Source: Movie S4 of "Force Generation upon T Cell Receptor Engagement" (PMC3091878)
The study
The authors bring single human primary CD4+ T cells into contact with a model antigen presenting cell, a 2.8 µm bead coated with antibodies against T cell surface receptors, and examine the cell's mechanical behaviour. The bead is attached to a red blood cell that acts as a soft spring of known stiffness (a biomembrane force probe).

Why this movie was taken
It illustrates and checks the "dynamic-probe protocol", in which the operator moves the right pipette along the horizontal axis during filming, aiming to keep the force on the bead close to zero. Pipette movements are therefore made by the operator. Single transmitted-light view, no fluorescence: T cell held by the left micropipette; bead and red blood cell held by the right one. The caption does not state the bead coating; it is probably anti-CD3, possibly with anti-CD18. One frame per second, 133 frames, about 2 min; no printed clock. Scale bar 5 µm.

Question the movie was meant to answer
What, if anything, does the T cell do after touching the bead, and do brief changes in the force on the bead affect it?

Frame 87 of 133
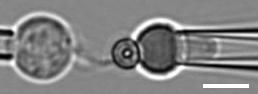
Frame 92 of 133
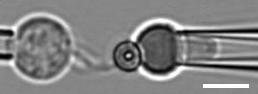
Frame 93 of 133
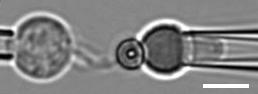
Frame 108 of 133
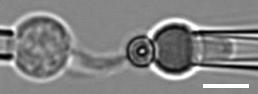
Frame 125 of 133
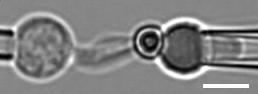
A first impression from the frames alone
The process turns its taper round: several roots on the body give way to a narrow neck, while the bead end widens into a leaf. Seen: in frames 80-108 several strands or contours leave the body over a base roughly 2-3 µm wide and converge on a narrower region of the bead. By frames 125-133 the process joins the body at a neck of about 1 µm or less, and its middle and bead end are several µm wide. The change falls mostly between frames 114 and 125 and overlaps the sideways swing of the bead. Known: a pulled membrane tether would not widen away from its base. Inference: the lower root may have let go of or merged with the body, a cortical ring may be narrowing the base, or a ribbon may have twisted so that it is edge-on at the body and face-on further out. A process wider at its tip than its root would fit material being added at the synapse rather than fed through the base.

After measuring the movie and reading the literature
T cell arm loses roots, splits at bead
In one T cell, the outline of the arm that pushes on a bead changes from broad at the cell and thin at the bead to the reverse within about 20 seconds, as side roots draw together and two edges come apart at the bead during a sideways swing; its main narrow attachment was there before, and the cause is untested.

What is missing comes first. The cause cannot be tested here: this movie has one view and no membrane or actin label. The counts are small: one event in one cell, and a partial repeat in one of three other long arms.

A T cell held in a pipette pushes an arm against a bead. The first reader saw its taper turn round. The change in outline is real. Near the bead the dark part is about 1 µm wide until frame 108, 1.2-1.4 µm at 112-119, 1.6 at 121 and 2.6 by 131-133, close to the bead's diameter. One dark line becomes two from frame 120. Three of four thresholds agree; the lowest picks up a faint extra line at 114-118. At the cell, three lines over 3.4 µm at frame 96 reduce to a shaft mostly 1.8-2.0 µm wide at 128-133. These base values are noisy, and 1.6 µm out the base is again about 3 µm wide at the end.

One part of the account is wrong. The neck did not form late: the gap in the bright rim where the main shaft joins is 0.5-1.1 µm from frame 72 on. What goes are side roots. Faint upper ones drift and fade; the lower one slides away until about 115, reverses, and joins the shaft near 122-125.

The bead loses focus at 109-114, the lower root reverses at about 115, the bead swings at 117-122, and its end of the arm splits from 120. Defocus alone does not fit, because the arm widens as the bead comes back into focus. The favoured reading, an inference, is a flattened sheet or two strands whose overlapping edges separate as the bead swings. Against it, a little widening comes before the swing and much of it after. Real spreading at the bead therefore remains a serious rival.

Movie S5, now measured, also loses a broad base during a swing: mostly 3-6 µm at frames 36-46, about 1.5 µm at 50-53. But its bead end was not clearly thin beforehand, and tracking there is poor. Unlike here, its base itself narrows. Movies S3 and S6 go the opposite way, narrow base first. So the direction of change is not a rule.

The paper describes tube-like arms and off-axis bending, but the parts read and figures 1-4, 6, S3, S5 and S6 do not give width, roots or twist. Figure S3 appears to plot this cell's length and force only. Twisting is known in filopodia (PMC8960877). What is left is a modest shape detail in one cell. Fast 3D imaging with membrane and actin markers would decide.

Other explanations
(1) Real spreading at the bead, about 30%. For: continues about 10 s after the swing, begins slightly before it, ends near bead width. Against: appears as two separating edges in step with the swing; no volume or actin measure. In S6 the densest actin sits near the base by frames 29-34, but at 16-17 it is in the outer part, so S6 does not settle it.
(2) Active narrowing of the base by a cortical ring, about 5-10%. Against here: the rim gap does not narrow. For: in S5 the base does narrow at fixed positions, from 3-6 to about 1.5 µm, though whole roots move there as well. Untested without myosin inhibition.
(3) Focus or optics, about 10%. For: the bead moves in z at 109-114; upper roots are faint and out of focus and may simply fade. Against: width 1.2-1.4 µm at the main bead defocus, growing as the bead refocuses; steady rim.
(4) Lower root let go: not favoured, since it slides back and joins the shaft; release out of the plane is not excluded.

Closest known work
Nearest opened: PMC3091878 itself (same cell; length, force, off-axis bending, tube or cup shape). Left as new: the measured change of width along the arm and the sliding and joining of its roots, in one cell.
PMC8960877 (passages opened): filopodia twist, coil and buckle through rotation of their actin shaft, with tips held by a trapped bead. Same idea of twist in a held protrusion; differs in thin filopodia and no taper change.
PMC3029235 (passages opened): neutrophil pseudopod push versus thin lamella around targets; no neck or taper reversal in the passages read.
PMC4255500 and PMC12265740 (search openings only): stable narrow-necked dendritic spines; T cell protrusions in CAR signalling.
Later papers of the same force-probe line were sought but not returned.

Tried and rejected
First bead tracking locked on the red cell and was discarded, redone backwards. Halo-based envelope widths were dominated by stray pixels; dark-line widths and arc kymographs used instead. Added on checking: threshold test and S5 measurement (an earlier try failed inside). Rejected: late neck formation, microscope focus jump, spliced frames. The Fura2 gap in S5 (frames 56-62) lies in the inner shaft, outside the narrow root, and does not decide between twist and thinning. Bead-to-pipette distance (51 to about 54 px near 123) is too coarse for force.

